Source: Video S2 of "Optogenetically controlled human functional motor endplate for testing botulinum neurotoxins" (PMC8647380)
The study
The authors grow motor neurons derived from human induced pluripotent stem cells together with human immortalized skeletal muscle cells, as a dish model of the nerve-muscle connection. They record muscle contractions and calcium, and test drugs, light stimulation of the neurons and botulinum neurotoxins.

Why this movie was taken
It shows the muscle cells on their own, for comparison with a companion movie of muscle cells grown with motor neurons. The cells are myotubes (long, multinucleated muscle cells) formed from the human myoblast line AB1167c4. The on-screen label reads "Myotubes mono-culture". It is a single panel of transmitted light; no fluorescent marker is shown, and the purple tint is not a stain described in the paper. No drug or toxin is mentioned. Cultures were examined at about day 15. The methods describe contraction films of 1 min with a frame every 300 ms at 37 °C, but it is not certain that this file follows that timing. No clock or scale bar is visible.

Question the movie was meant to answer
What contractile activity, if any, do myotubes show when cultured without motor neurons?

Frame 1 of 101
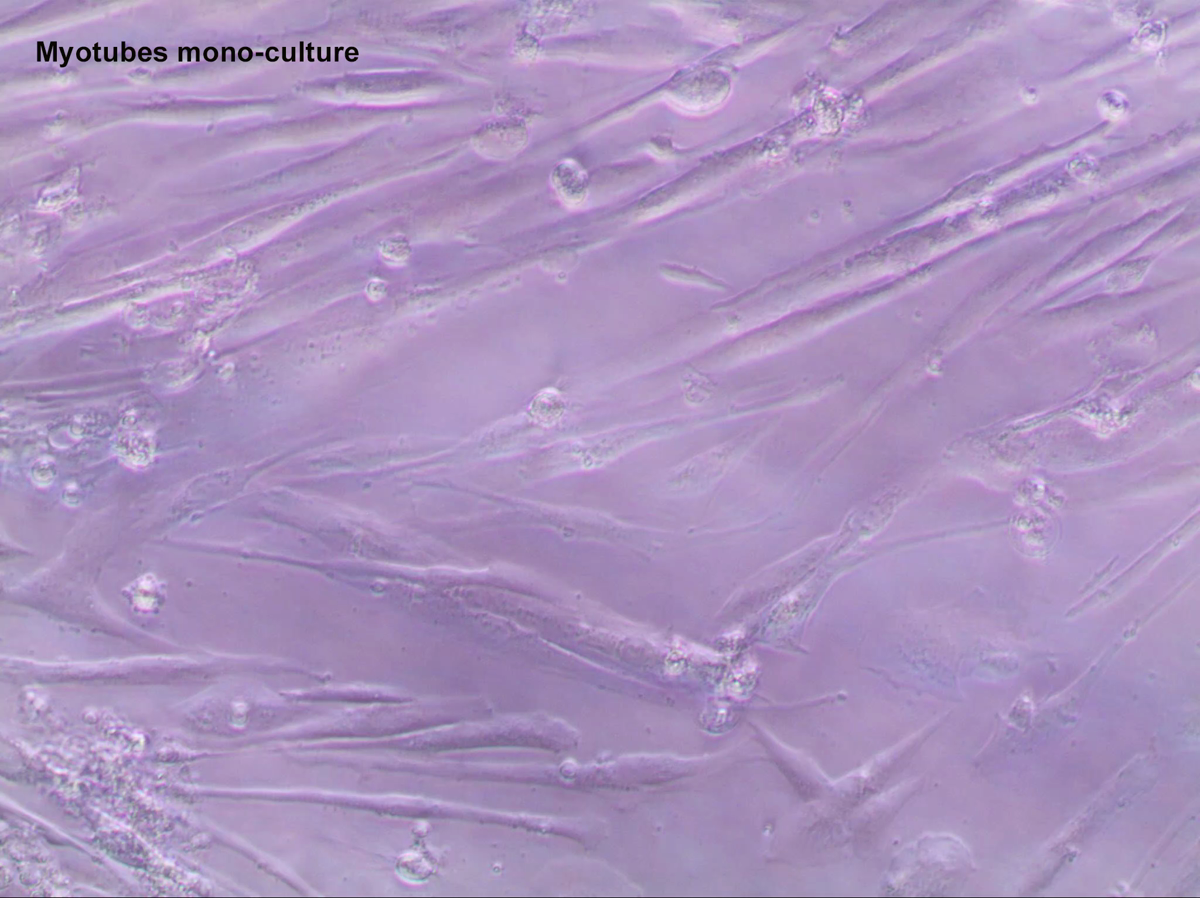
The culture is human skeletal muscle grown without its nerve. AB1167c4 myoblasts have left the cell cycle, aligned and fused into multinucleated myotubes, seen here as long, roughly parallel, phase-outlined cylinders in the upper field and less ordered, tapering cells below. Thin spindle cells and flat, faint cells between them are probably unfused myoblasts. The rounded, granular, refractile bodies on top are probably dying or detached cells, common in a culture about two weeks old.

In the body, acetylcholine from a motor neuron depolarizes the muscle membrane; voltage sensors in the membrane then open ryanodine receptors, calcium leaves the sarcoplasmic reticulum, and myosin pulls on actin. Here no neuron supplies that trigger. Any shortening would have to start within the muscle cell, for example from unstable membrane potential or spontaneous calcium release, which cultured myotubes of other origins can show. Stillness would fit missing drive but could equally reflect immature sarcomeres or coupling, since nothing here tests whether the cells can contract.

One frame cannot show whether any cell is active. The myotubes are attached and extended, and cross-striations cannot be made out at this resolution, so sarcomere maturity stays open. The attached debris should serve as natural markers: a twitch would tug it along the cell's axis and let it return.

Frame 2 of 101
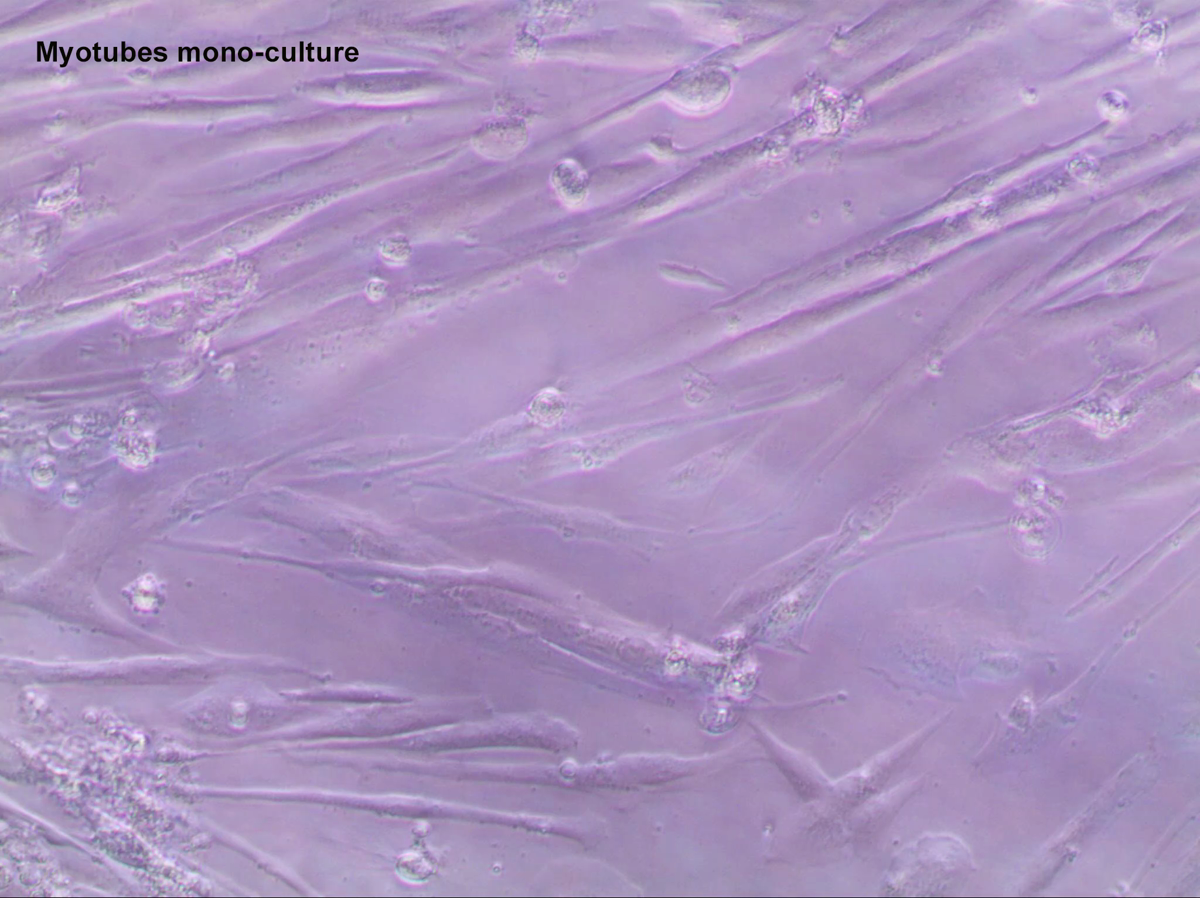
The myotubes show no contraction over this interval. None shortens, thickens or bends, and the refractile debris on them, including the cluster where several cells meet in the central area, keeps its position to within about 0.02% of the field width. A contraction in an attached myotube should have displaced this material along the cell's axis.

The match is closer than living muscle needs to be. Even the small loose particles and poorly attached rounded bodies do not jitter; only a fine grain changes, without following any cell. Both images may therefore show the same instant, in which case the pair holds a resting posture but no elapsed time in which a cell could have twitched.

One pair says little about excitability in any case, since spontaneous activity in cultured muscle is often sparse, with long pauses. Calcium release too weak or too local to move the cell would be invisible in transmitted light, so stillness here means no detectable shortening, not necessarily a silent membrane or calcium store.

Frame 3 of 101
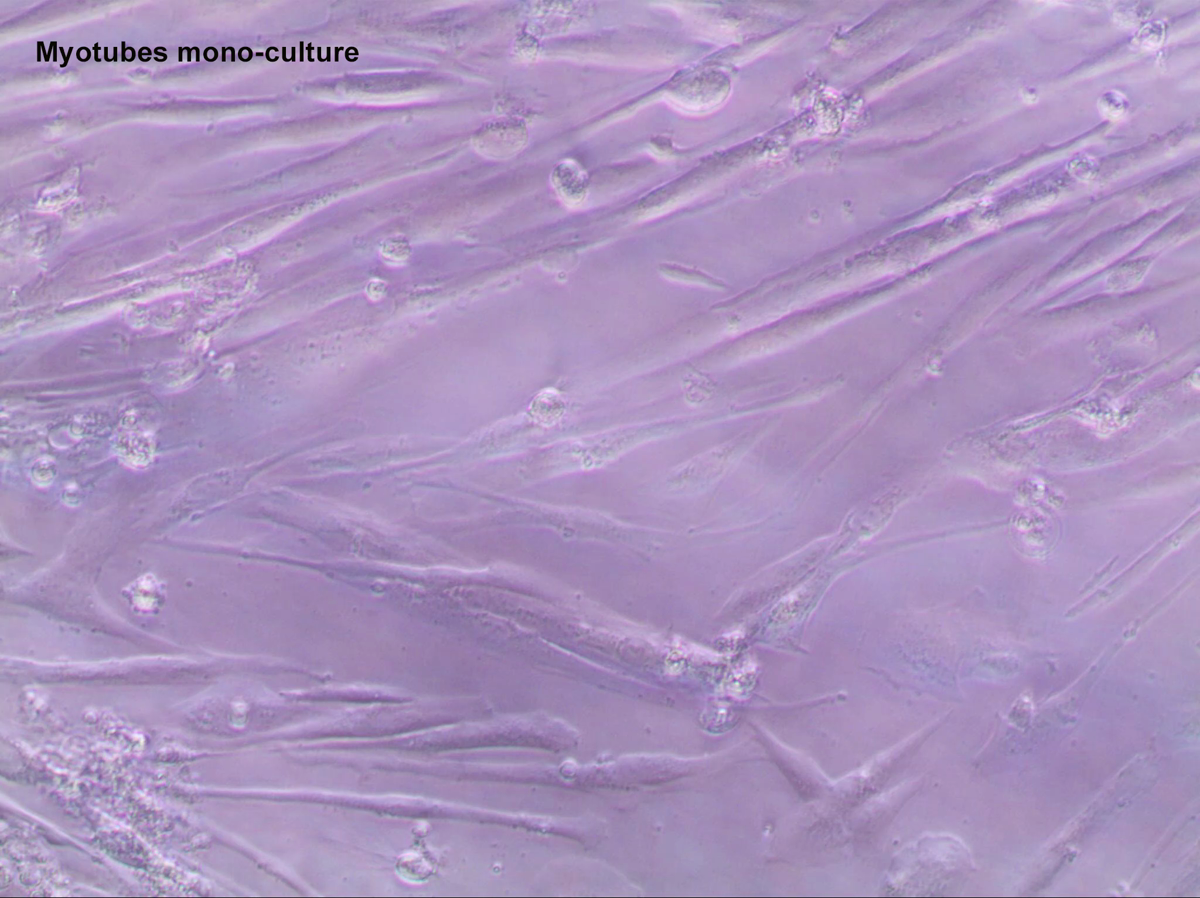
The myotubes again show no detectable shortening. In the aligned bundle and among the cells below it, the edges hold their length and curvature, and the granular bodies lying on the myotubes keep their spacing from one another and from the cells beneath. The only change is a fine grain, slightly stronger wherever cells and debris give texture, as image coding would produce; nothing is drawn along a myotube's axis.

This third image adds little physiological evidence. Loose particles are again held as exactly as the attached cells, so it may be another copy of one picture rather than a later moment, and three copies of one instant could not argue against twitching, fast or slow. What can be said is that the muscle is caught extended and relaxed. Subthreshold membranes without nerve input would look like this, and so would immature sarcomeres, weak coupling between membrane and calcium store, or an active myotube between twitches.

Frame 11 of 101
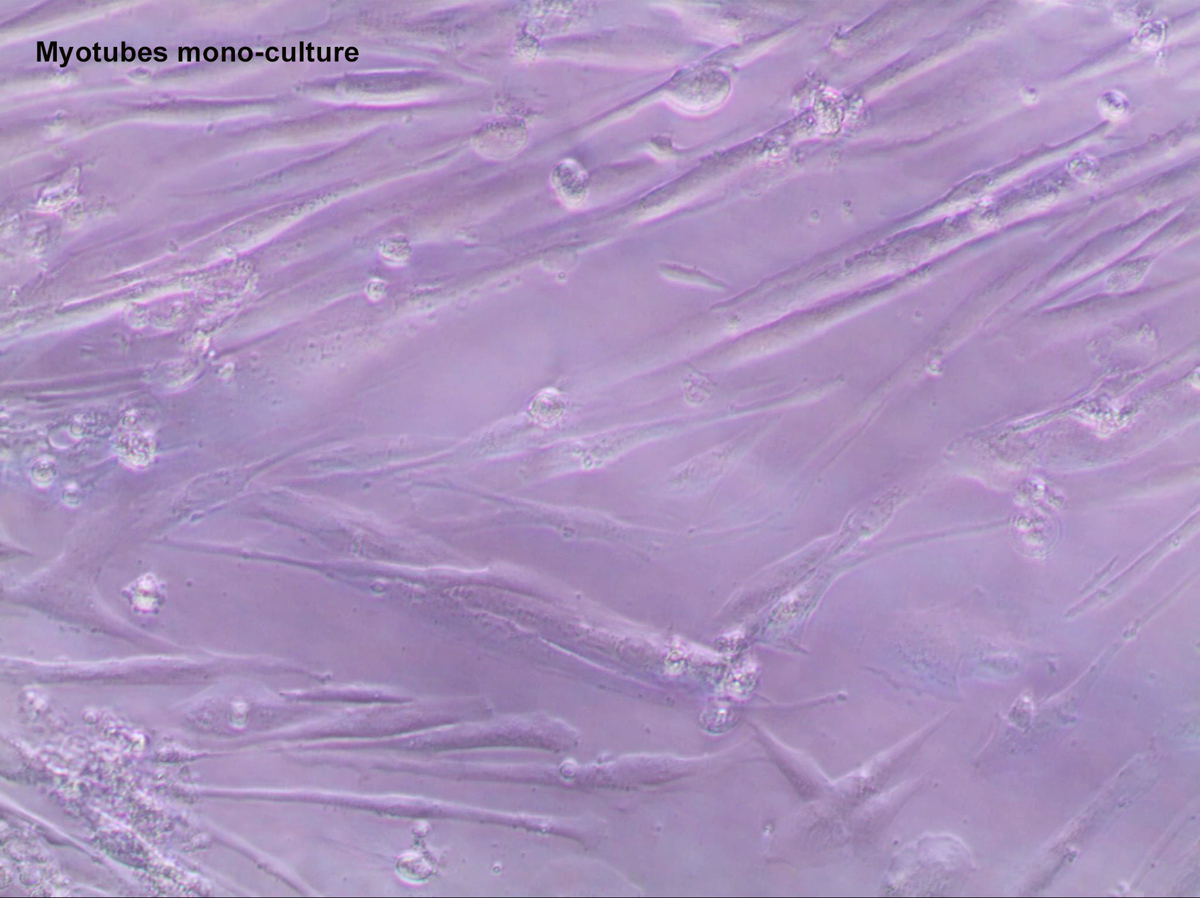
The myotubes are unchanged, but this interval records no passing time. Frames 3 to 10 are one exactly repeated image, and frame 11 differs from it only by a fine grain that moves no cell or particle. Along the paired myotubes in the aligned bundle, the edges, tapered ends and attached granules lie exactly where they did, and so do the small spindle cell and loose particles beside them.

A live recording of quiet muscle would still vary a little from image to image, as loose particles drift and the camera adds noise. Exact repetition points instead to a held picture, almost certainly a single still. The eight-frame gap therefore cannot count as about 2.4 s of relaxed muscle, and it argues neither against a contracture from a lasting rise in calcium nor against twitches. It shows only that, at the instant captured, the myotubes were extended and attached. Missing nerve drive is compatible with that posture but is not tested by it.

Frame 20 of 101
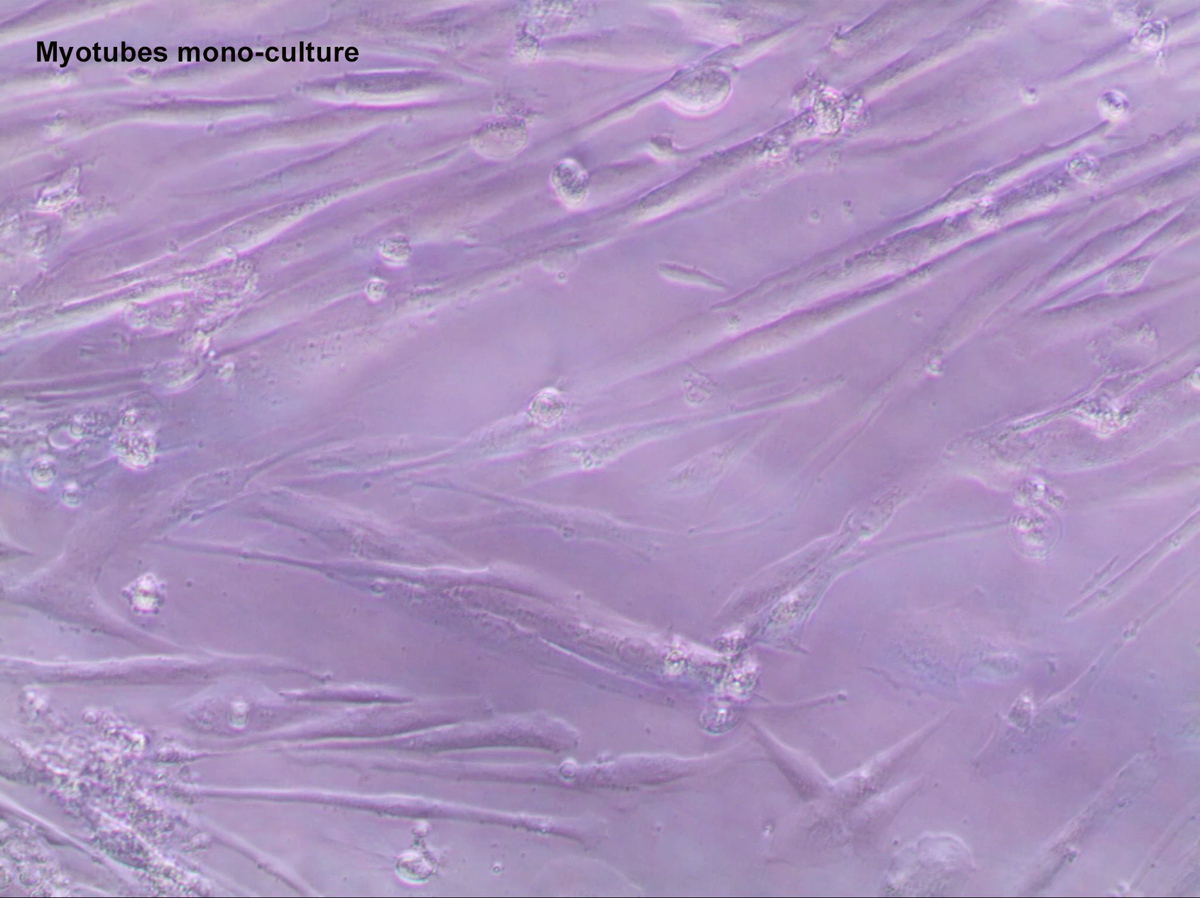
The myotubes hold exactly the same posture, and again no new moment is shown. Frames 11 to 19 are one repeated image, and frame 20 returns to an exact copy of frame 3. The paired myotubes in the aligned bundle, the thinner cells beside them and those meeting at the central cluster keep every outline, because this is the same picture rather than muscle that stayed at one length.

The sampled images therefore cannot be counted as five separate looks at resting muscle, and they give no evidence for or against frequent contraction, rare twitches or slow creep from a build-up of resting calcium. Other work supplies what the film does not: human myotubes cultured without neurons typically do not contract spontaneously (PMC7909653), and none contracted in aneural cultures of an immortalized human line whose innervated partners did (PMC7599749). A quiet AB1167c4 culture would fit those reports, probably because no acetylcholine brings the membranes to threshold, but immature coupling or sarcomeres would also fit.

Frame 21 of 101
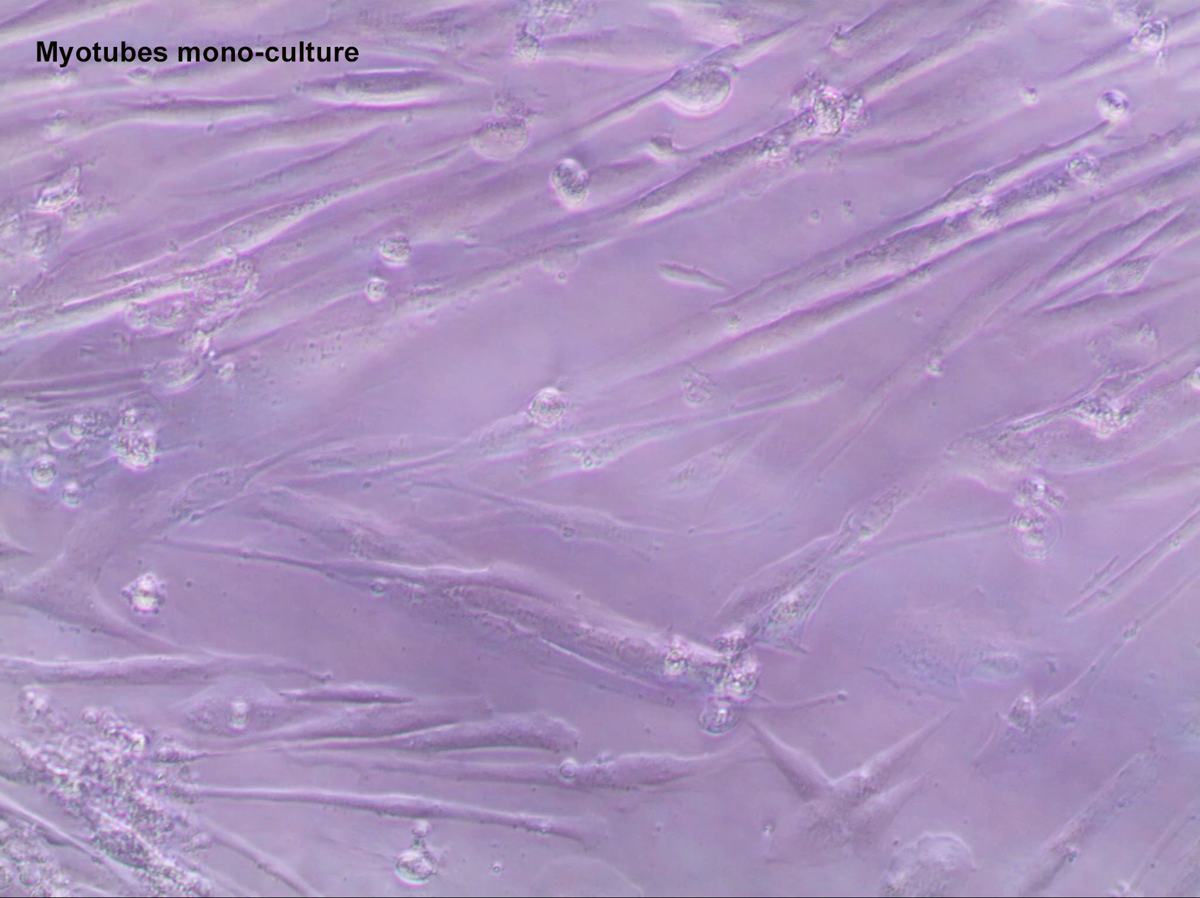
The myotubes show no contraction from one frame to the next, and this pair could not have revealed one. Frame 21 is an exact copy of frame 2, so the change from frame 20 is a switch between two renderings of the same picture. The granular debris on the myotubes keeps its place on the cell surface and its distance from the rounded, probably dying cells beside it, and no edge shortens, thickens or bends.

Neighbouring frames about 0.3 s apart would normally be well placed to catch a myotube part-way through shortening or relaxing. Here the two images carry no such interval, so they give no window on whether the muscle was quiet. The cells' relaxed look is that of a single instant, and spontaneous activity, calcium release and contractile maturity all remain untested.

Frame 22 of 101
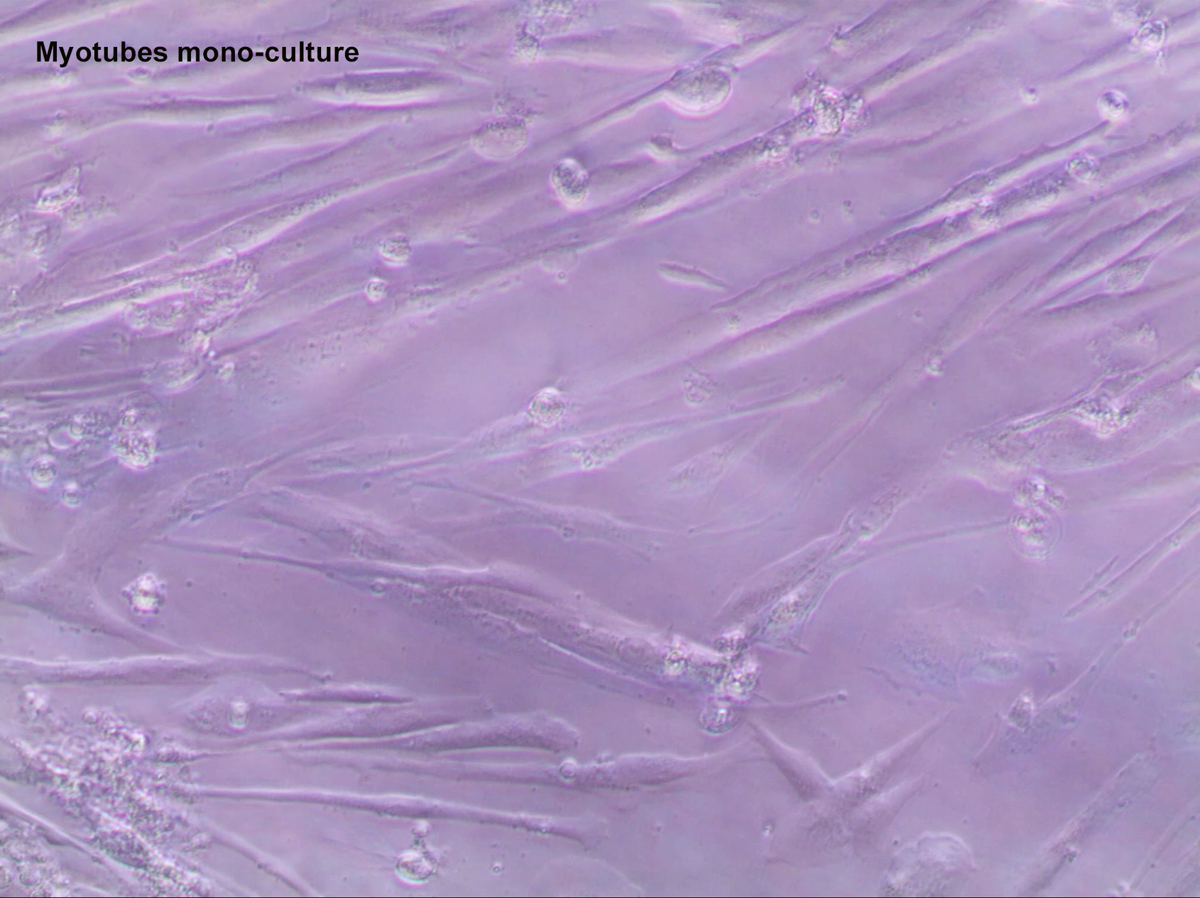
The myotubes are shown in the same relaxed posture once more, and no physiological time has been added. Frame 22 is an exact copy of frames 3 and 20, so the myotube running past the granular patch, the debris on it, the nearby pair of rounded cells and the flat, spread cell below the bundle are all necessarily unchanged.

Frames 20 to 22 are not a run of about 0.6 s in which a twitch was looked for and missed. Repeated returns to earlier images, with even loose particles in their old places, do not occur in a live scene, so this is almost certainly one still picture of the culture held on screen. It is consistent with muscle that is quiet without nerve-released acetylcholine, but a still of an active culture between twitches would look the same. Whether these cells contract, or can contract, is not tested here.

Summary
AB1167c4 myoblasts have fused into long myotubes, well aligned in the upper field and less ordered below, with probable unfused cells and dying, rounded cells among them. In muscle, nerve-released acetylcholine depolarizes the membrane, ryanodine receptors release stored calcium, and myosin pulls on actin. These myotubes have no neuron, so any twitch would have to start within the muscle cell.

None is seen, but the file could not have shown one. All 101 frames are four near-identical renderings of one picture: long runs are exact copies, and later frames return exactly to earlier ones. No myotube or attached debris moves by more than about 0.02% of the field width, and loose particles do not jitter either. It is almost certainly a still image shown as a movie. It therefore records the myotubes' shape, extended and attached, and not a period of inactivity.

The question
The movie does not answer the question on its own. No contraction appears in any of the 101 frames, but with no passing time recorded, that excludes neither twitches nor slow shortening, and no duration of rest can be stated. The authors may well have seen a quiet culture and chosen a still to represent it; the film cannot confirm this. In the companion co-culture movie every frame differs, and myotubes pull their surroundings about nine or ten times in 130 frames, each pull lasting roughly three to five frames, so a real recording sampled that way would have revealed similar twitches here. Other work supports quiet muscle: human myotubes without neurons typically do not contract spontaneously (PMC7909653), and aneural cultures of another human line did not (PMC7599749). Settling it here needs a real time series of the mono-culture, calcium imaging, and a test that these myotubes can contract, such as electrical stimulation or added acetylcholine.

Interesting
1. A cell in the lower field has several tapering arms spreading from one body. It could be a branched myotube, formed by fusion at an angle, or a flat non-muscle cell. I am unsure which. Staining for myosin heavy chain and nuclei would decide, and branched myotubes could then be tested for uneven force.

2. Several differently oriented cells meet at a cluster of rounded, refractile bodies in the central area. The cluster may be a shared anchor under passive tension, or only debris caught where cells cross. Confidence is low. Cutting one cell with a laser and watching for recoil would reveal tension, and vinculin staining would show adhesions.

3. Rounded bodies sit on or beside many myotubes, and one large, smooth-edged body lies at a narrow cell process. They could be dying myoblasts, membrane blebs or retracted myotube ends. Death of some cells is fairly likely, but its cause is unknown. Annexin V and propidium iodide with a muscle marker, followed over days, would identify them and show whether innervation changes their number.

